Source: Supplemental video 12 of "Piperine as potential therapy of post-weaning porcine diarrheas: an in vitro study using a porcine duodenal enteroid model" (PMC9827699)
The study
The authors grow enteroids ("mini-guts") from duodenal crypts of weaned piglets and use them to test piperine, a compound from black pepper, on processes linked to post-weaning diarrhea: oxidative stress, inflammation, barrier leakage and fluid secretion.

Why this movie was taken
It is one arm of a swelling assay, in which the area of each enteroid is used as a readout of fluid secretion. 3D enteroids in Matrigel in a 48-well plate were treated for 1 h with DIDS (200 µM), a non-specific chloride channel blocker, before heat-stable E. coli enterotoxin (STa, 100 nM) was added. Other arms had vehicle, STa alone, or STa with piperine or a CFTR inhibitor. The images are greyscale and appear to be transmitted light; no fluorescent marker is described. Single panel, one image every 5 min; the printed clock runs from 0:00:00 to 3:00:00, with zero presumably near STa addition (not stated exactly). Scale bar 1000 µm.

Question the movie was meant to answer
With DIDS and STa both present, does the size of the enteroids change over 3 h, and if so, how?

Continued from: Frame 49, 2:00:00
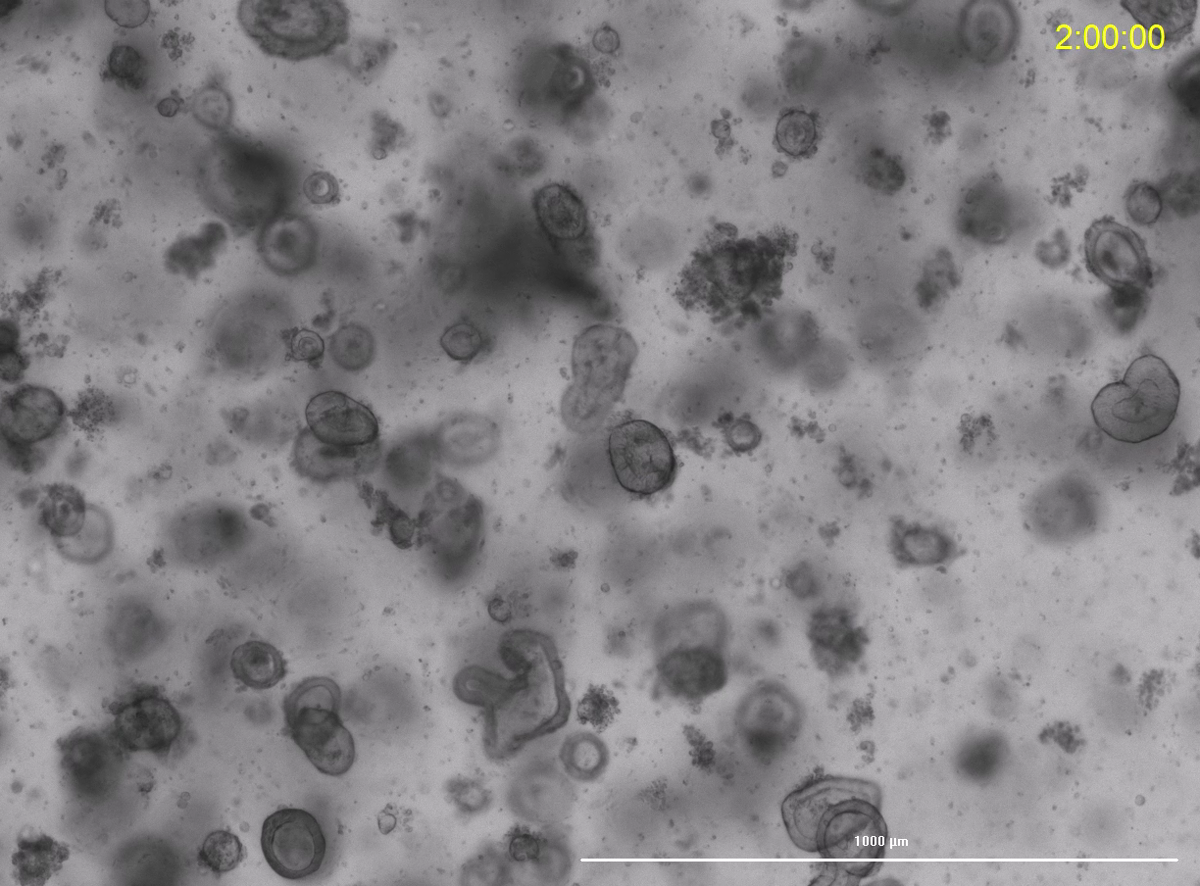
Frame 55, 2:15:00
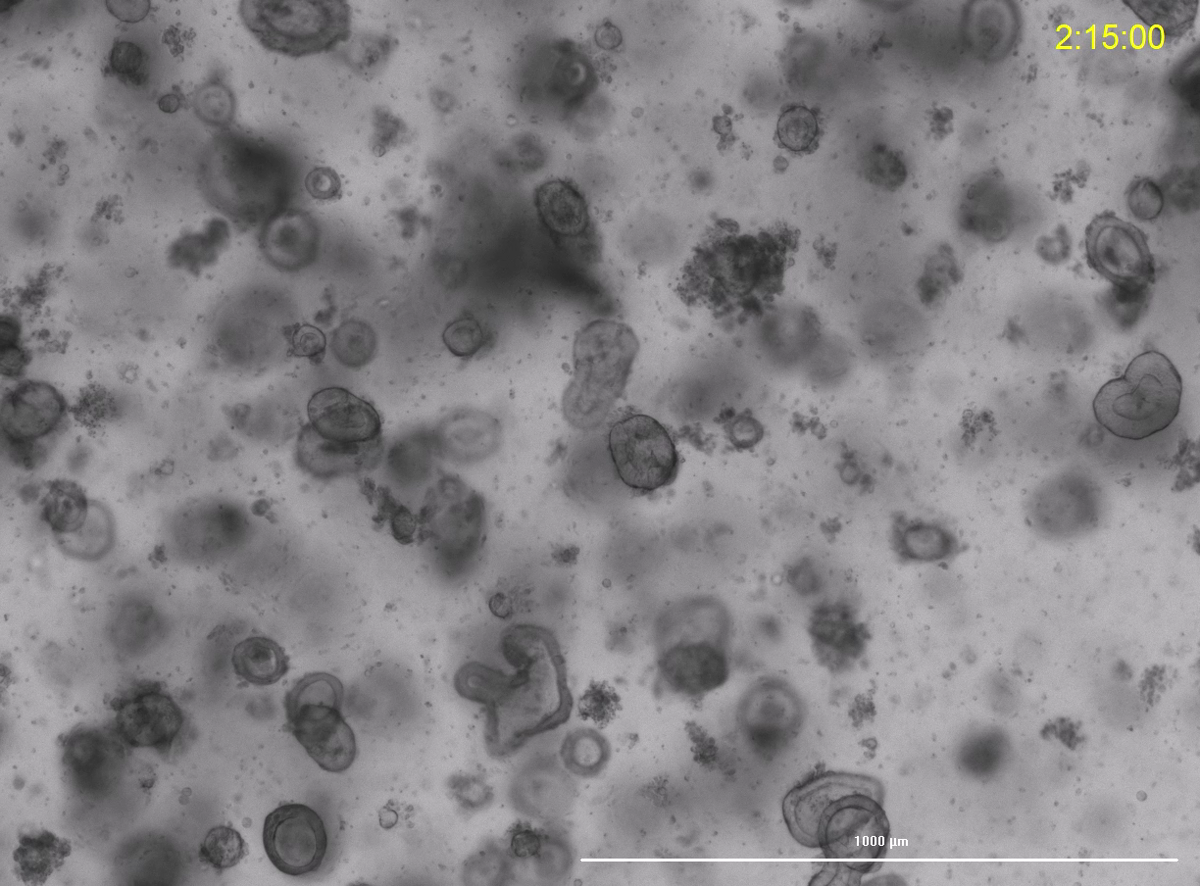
The enteroids fill only slowly over these 15 minutes, and the early responders are near a plateau. The dense oval is about 33% above its starting area, with a lumen near 75 µm and a wall about 20 µm thick. The small thick-walled enteroid has edged up to about 30%. In the kidney-shaped one the inner contour is now clear and bends with the outer notch, so an apical border encloses a lumen inside a thick epithelium. The central oval, with its crease, and the waisted enteroid remain weak responders.

The dense oval provides a check that this is true filling. The rise in its outer volume since the start, roughly 0.3 nL for a sphere, is close to the volume of its present lumen, about 0.2 nL. Its epithelium has been spread around new fluid rather than merely becoming easier to see.

There is no abrupt late acceleration, as might follow loss of a DIDS block. DIDS hydrolyses over hours but can bind some transporter lysines covalently, so steadiness cannot tell whether it is still acting. No sac collapses.

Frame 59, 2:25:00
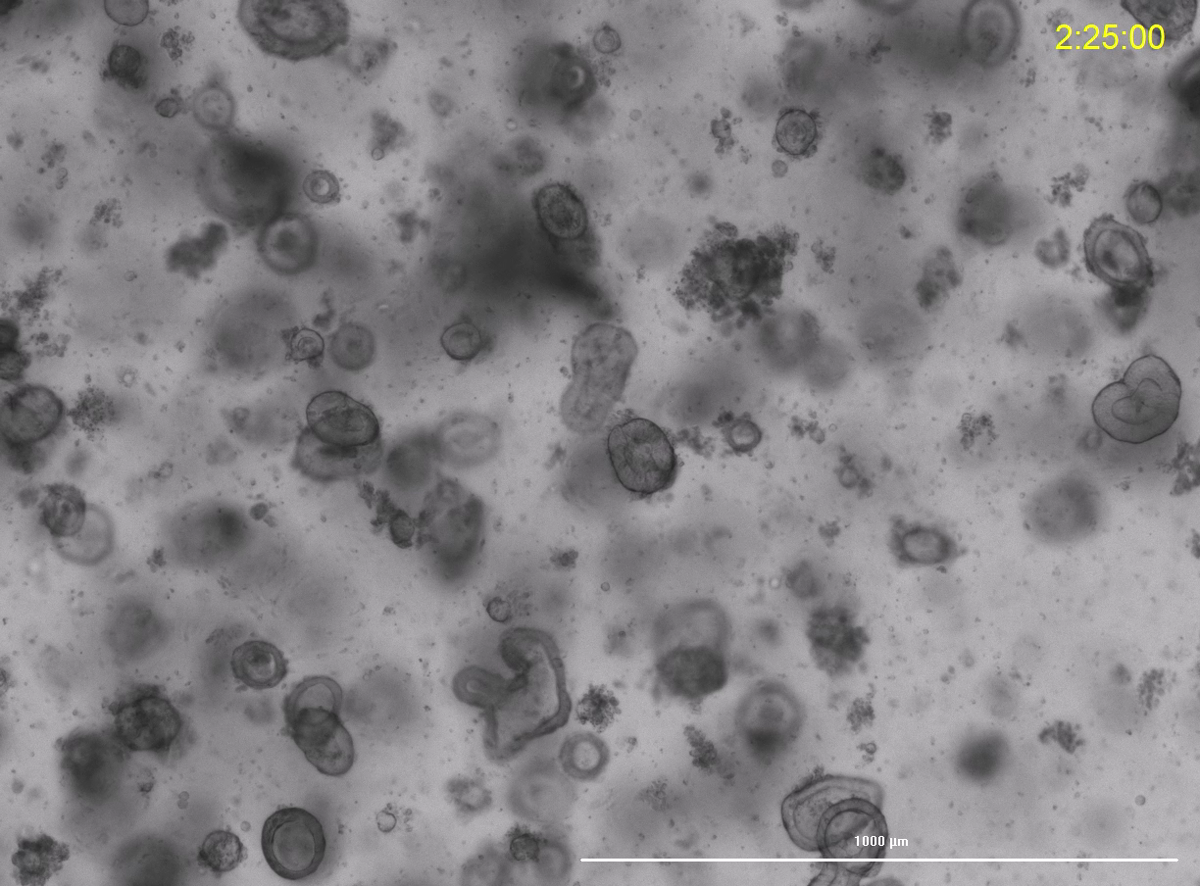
The enteroids neither gain nor lose measurable fluid over these ten minutes, so the opened lumens are close to steady at 2:25. The dense oval stays about 33% and the small thick-walled enteroid about 31% above their starting areas. The latter keeps its luminal clump and the clear crescent beside it, and the kidney-shaped one keeps its notch and inner contour. The central oval is still about 110 by 125 µm.

The lack of shrinkage is informative. After secretion has filled a lumen, continued absorption or leakage without fresh secretion should slowly deflate it, deepening folds and narrowing the space. Neither is visible, so secretion is probably still matching any loss, or both fluxes have become small.

In other work, cGMP from guanylate cyclase C also inhibits the sodium–hydrogen exchanger NHE3, which would reduce absorption and help to hold lumens open. Nothing here reports cGMP or sodium uptake directly.

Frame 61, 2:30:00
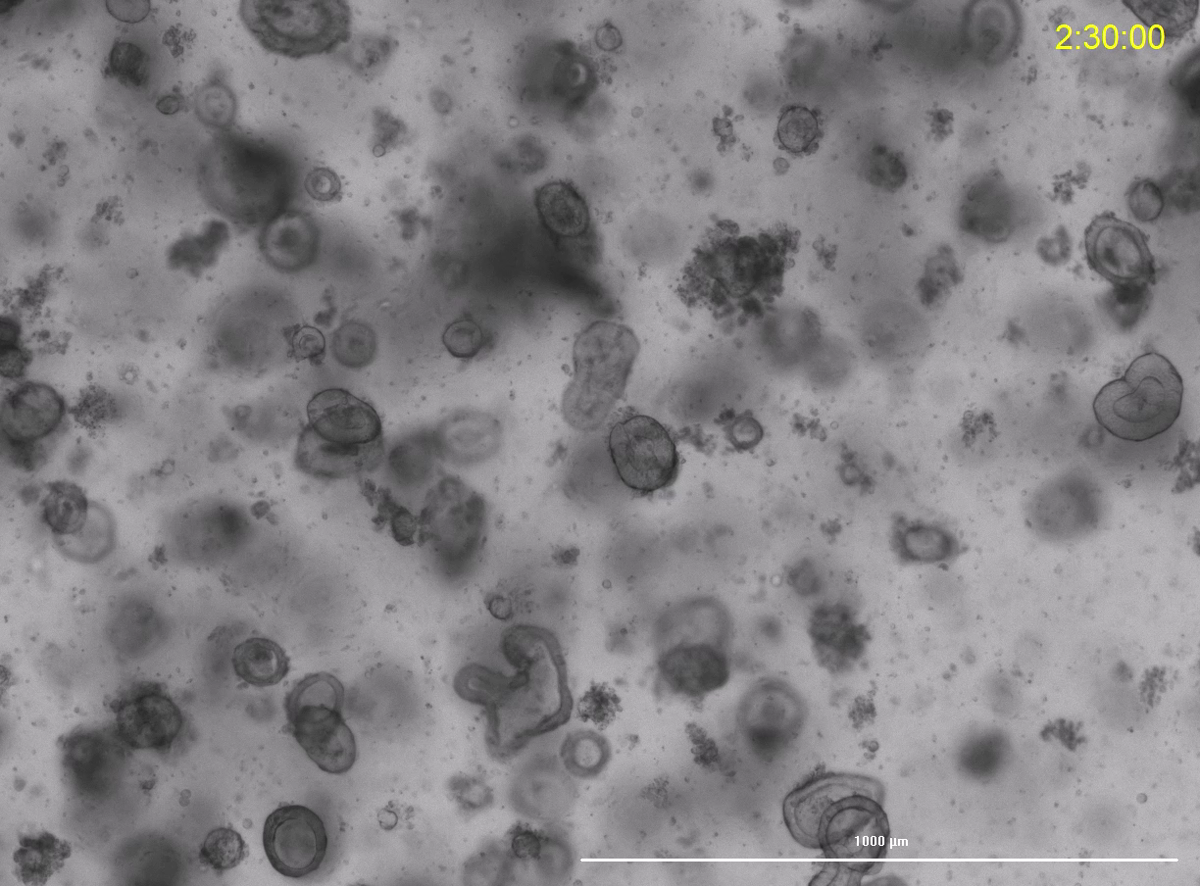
The enteroids gain or lose no clear amount of fluid over these five minutes, so they remain near a plateau. The dense oval holds about 34% above its starting area and the small round enteroid beside the lobed one about 12%, with a lumen still near 44 µm. The waisted enteroid's edge is slightly crisper, but its waist is no wider, so a small focus change explains this better than filling. The kidney-shaped one keeps its notch and is now about 10% larger than at the start.

The filled lumens show that at least part of this population could still move ions and water after the DIDS hour. General loss of secretory function therefore does not explain the modest outer swelling. In the same study's movie with forskolin and DIDS, enteroids swell strongly, and those followed reach well above 1.5 times their starting area. DIDS thus leaves the machinery for a large secretory response intact when guanylate cyclase C is bypassed. Here the weaker drive probably reflects STa signalling, its access, or a partial effect of DIDS on this pathway.

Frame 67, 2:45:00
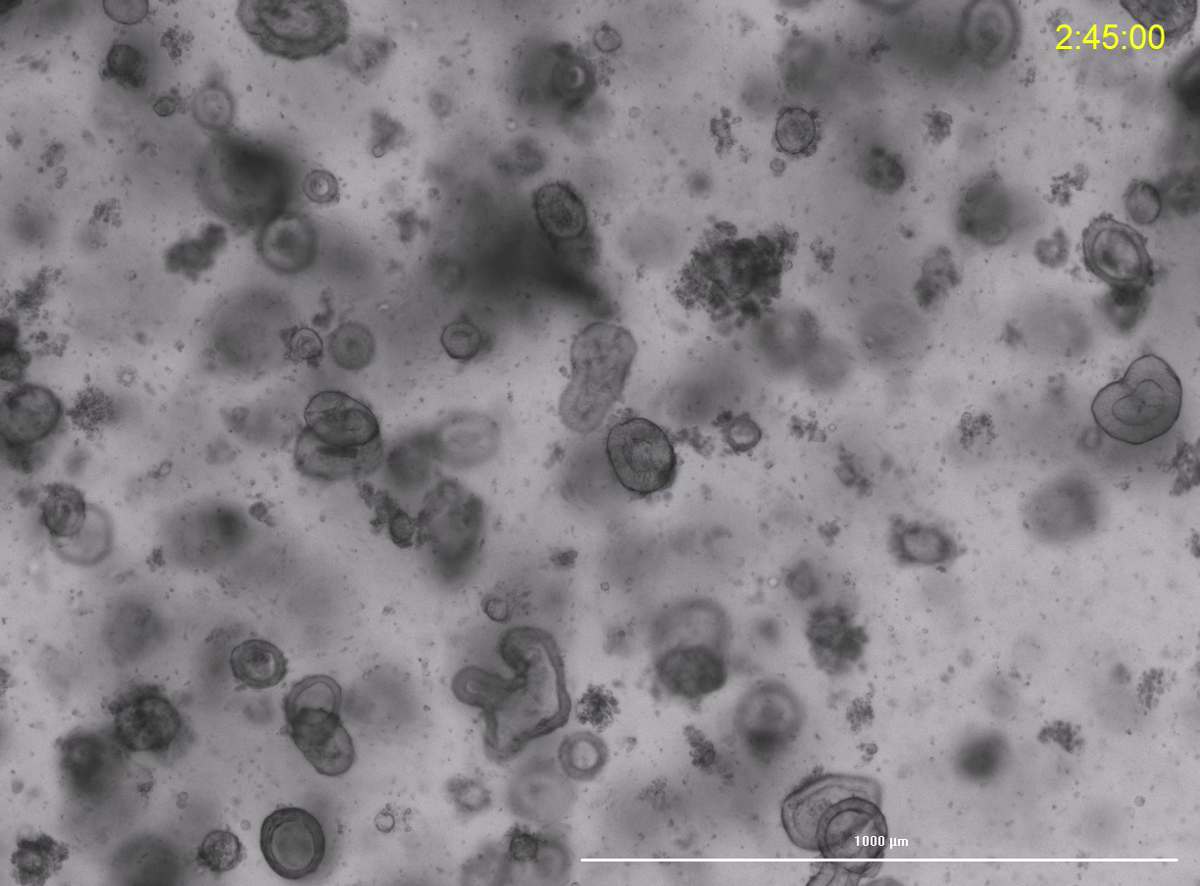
The enteroids change only slightly over these 15 minutes and retain their open lumens at 2:45. The dense oval and the small thick-walled enteroid are each about 34% above their starting areas, the small round one about 14% and the kidney-shaped one about 10%. The central oval has drifted up by about 5%; its internal texture varies, but its outline remains near 110 by 125 µm. The waisted enteroid keeps its waist.

The lobed enteroid now has a broad clear lumen in its body, bounded by a distinct epithelial band, while its side arm stays narrow. The arms may be crypt-like buds. In other work CFTR is most abundant in crypts, but fluid released there would drain into the shared body lumen, which should widen more easily than a thick-walled arm. The narrow arm therefore does not show that crypt-like cells failed to secrete.

A responsive subset is clear: dense and small thick-walled enteroids have opened lumens and enlarged, whereas the central oval has barely grown. Differences in starting lumen, wall stiffness, toxin access or DIDS sensitivity could all contribute.

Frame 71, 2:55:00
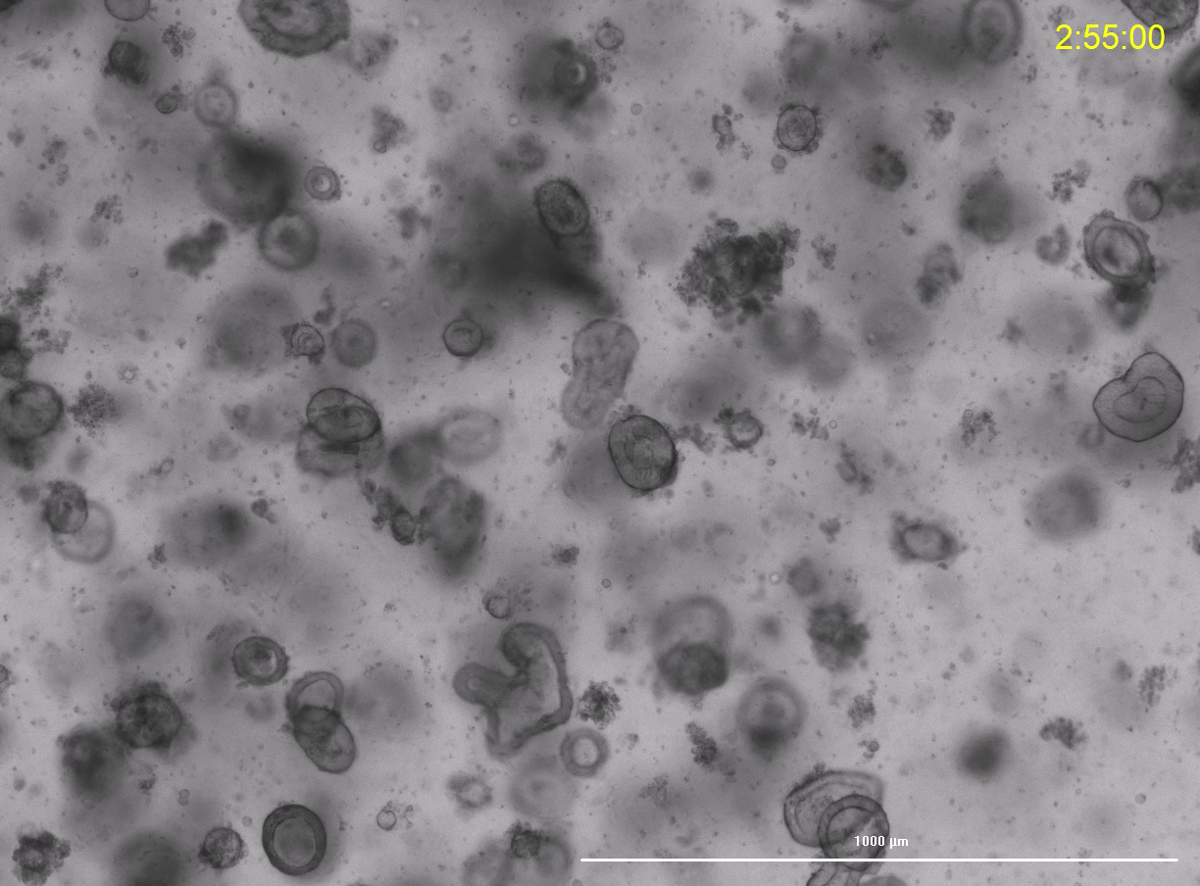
The enteroids stay near plateau over these ten minutes, with no measurable loss of the fluid they gained. The central oval is about 115 by 125 µm, and its radial lines, probably lateral borders of tall columnar cells, are clear again along its lower side, so that epithelium shows little stretch. The kidney-shaped enteroid keeps its notch and inner contour, and the lobed one keeps its wide body lumen and narrow arm. The small ring-shaped enteroid beside the central oval looks more angular but not collapsed, so focus may explain its outline.

In the assay's own terms, outer area has risen by about 6% in the central oval, 11% in the kidney-shaped enteroid and 34% in the dense oval since early in the recording. In the same study's vehicle movie, enteroids followed in the same way gained about 6% at the median, so the central oval is hardly above background while the dense oval clearly is. In the STa-alone movie the median gain was about 21%, with many lumens opening in the same manner. DIDS may weaken the outer swelling somewhat, but it does not prevent secretion, and one well per arm with overlapping responses cannot settle the size of its effect.

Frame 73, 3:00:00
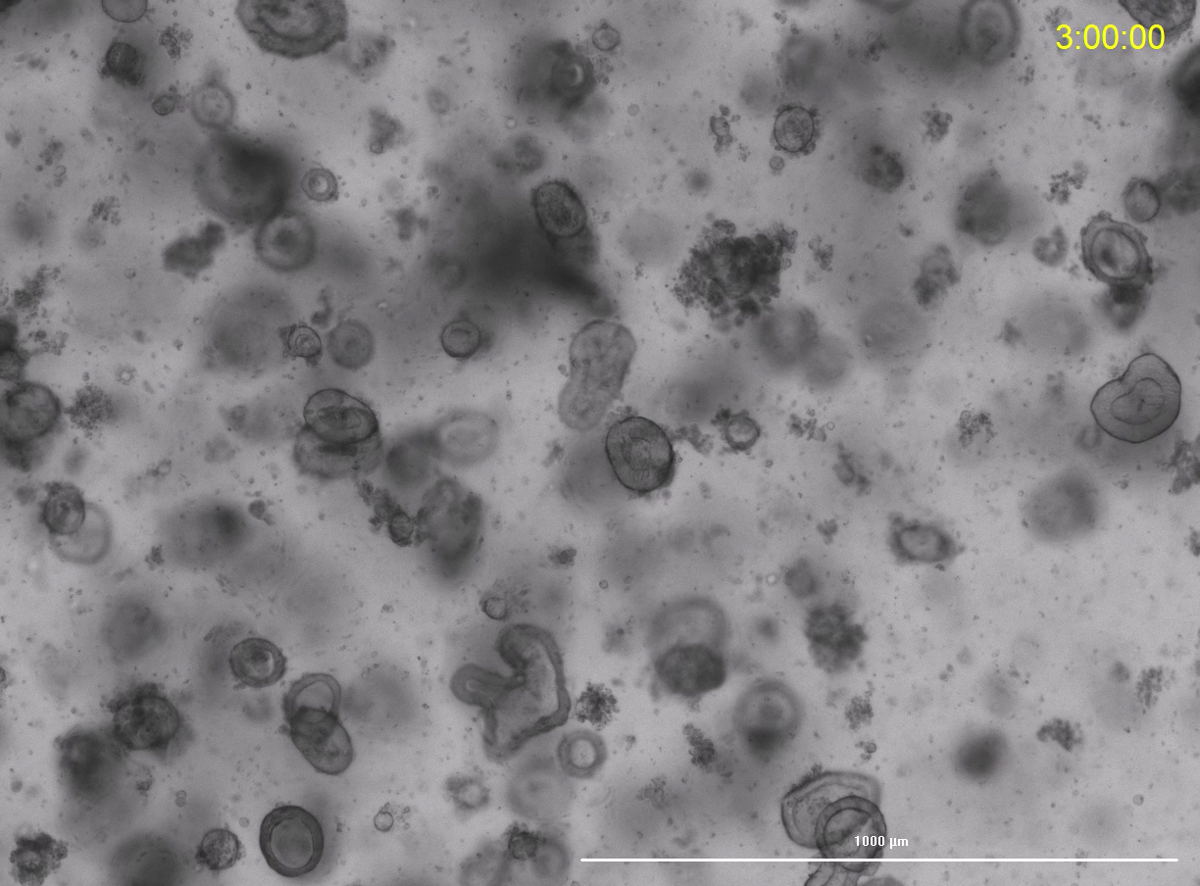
The enteroids gain or lose no clear amount of fluid over these last five minutes, so the recording ends with their opened lumens near balance. The dense oval next to the overlapping pair holds a lumen about 75 µm wide, the small round enteroid one about 42 µm wide, and the lobed and folded enteroids have distinct clear lumens. The central oval remains about 110 by 125 µm with tall epithelium along its lower side, and the waisted and kidney-shaped enteroids keep their indentations. The small ring-shaped enteroid beside the central oval is not collapsing.

Across three hours, enteroids exposed to DIDS and STa therefore responded by opening their lumens, with modest and uneven outer swelling: roughly 0–34%, with a median near 13% among nine that I could outline. The simplest reading is that STa reached guanylate cyclase C and drove secretion through a pathway that DIDS does not fully block, probably including CFTR. The movie does not report cGMP or channel activity. Slower entry near the end probably reflects secretion coming into balance with wall tension, absorption or leak.

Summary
Each enteroid is a duodenal epithelial sac, probably with its apical membrane facing a sealed lumen. STa should activate apical guanylate cyclase C, raising cGMP and opening CFTR; chloride, sodium and water would then enter and stretch the sac. DIDS blocks some chloride channels and basolateral anion transporters, but is a poor external CFTR blocker.

At 0:00:00 most sharply outlined enteroids had an even interior with no distinct lumen. From about 0:20:00 to 0:35:00 lumens began to open, first in the small round enteroid beside the lobed one and in the dense oval next to the overlapping pair. The lobed and folded enteroids followed by about 0:45:00, two small enteroids with luminal clumps by about 0:55:00, and the kidney-shaped one by about 1:35:00. The dense oval widened from about 100 to 115 µm around a lumen of about 75 µm, mostly between 0:20:00 and 1:20:00. The strongest responders then slowed, and retained their fluid to 3:00:00. The central oval and the waisted enteroid changed little. No sharply focused sac burst or collapsed.

The picture sharpened during the first 40 minutes, but focus does not explain the filling: outer diameters grew, walls thinned and lumens kept widening afterwards. The dense oval's gain in outer volume, about 0.3 nL, roughly matches its final lumen volume.

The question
With DIDS and STa together, the enteroids increase in size modestly and unevenly, and many open a lumen. Outer area rose by 0–34%, median about 13%, in nine enteroids that could be outlined. In the same study's vehicle movie the median was about 6%, with no comparable wave of lumen opening; with STa alone it was about 21%, with similar opening. Secretion therefore continues despite DIDS, and DIDS may reduce it partly. The answer is clear for lumen opening in the responders, but only approximate for the size of any DIDS effect: many enteroids are out of focus, individual responses overlap, and only one movie was compared per arm. In the movie with forskolin and DIDS, enteroids swell strongly, so DIDS does not abolish secretory capacity.

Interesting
1. Lumen opening outruns outer growth. The small round enteroid went from no clear lumen to one about 42 µm wide while its outer area rose by only about 13%. Outer area, the assay's readout, can thus understate early secretion. Confidence is high for this enteroid. Confocal z-stacks with a membrane dye would give lumen volume directly.

2. The responses are staggered: the small round enteroid opens near 0:20:00, while the kidney-shaped one shows an inner contour only around 1:20:00–1:35:00, and the central oval barely grows. Uneven STa passage through tight junctions is one explanation, since such passage has been proposed in porcine enteroids (PMC8235647). Different transporter levels, wall stiffness or DIDS sensitivity are others. A cGMP reporter with a small fluorescent leak tracer could test whether late responders are late to receive the signal. I am confident of the stagger, not its cause.

3. Cell-like fragments crust the outer surface of several small enteroids throughout. They may be trapped culture remnants, or cells shed outward from reversed-polarity epithelium, which would expose guanylate cyclase C to STa. I am confident of the crusts, not their origin. Villin, ZO-1 and cleaved caspase-3 staining would help distinguish these.

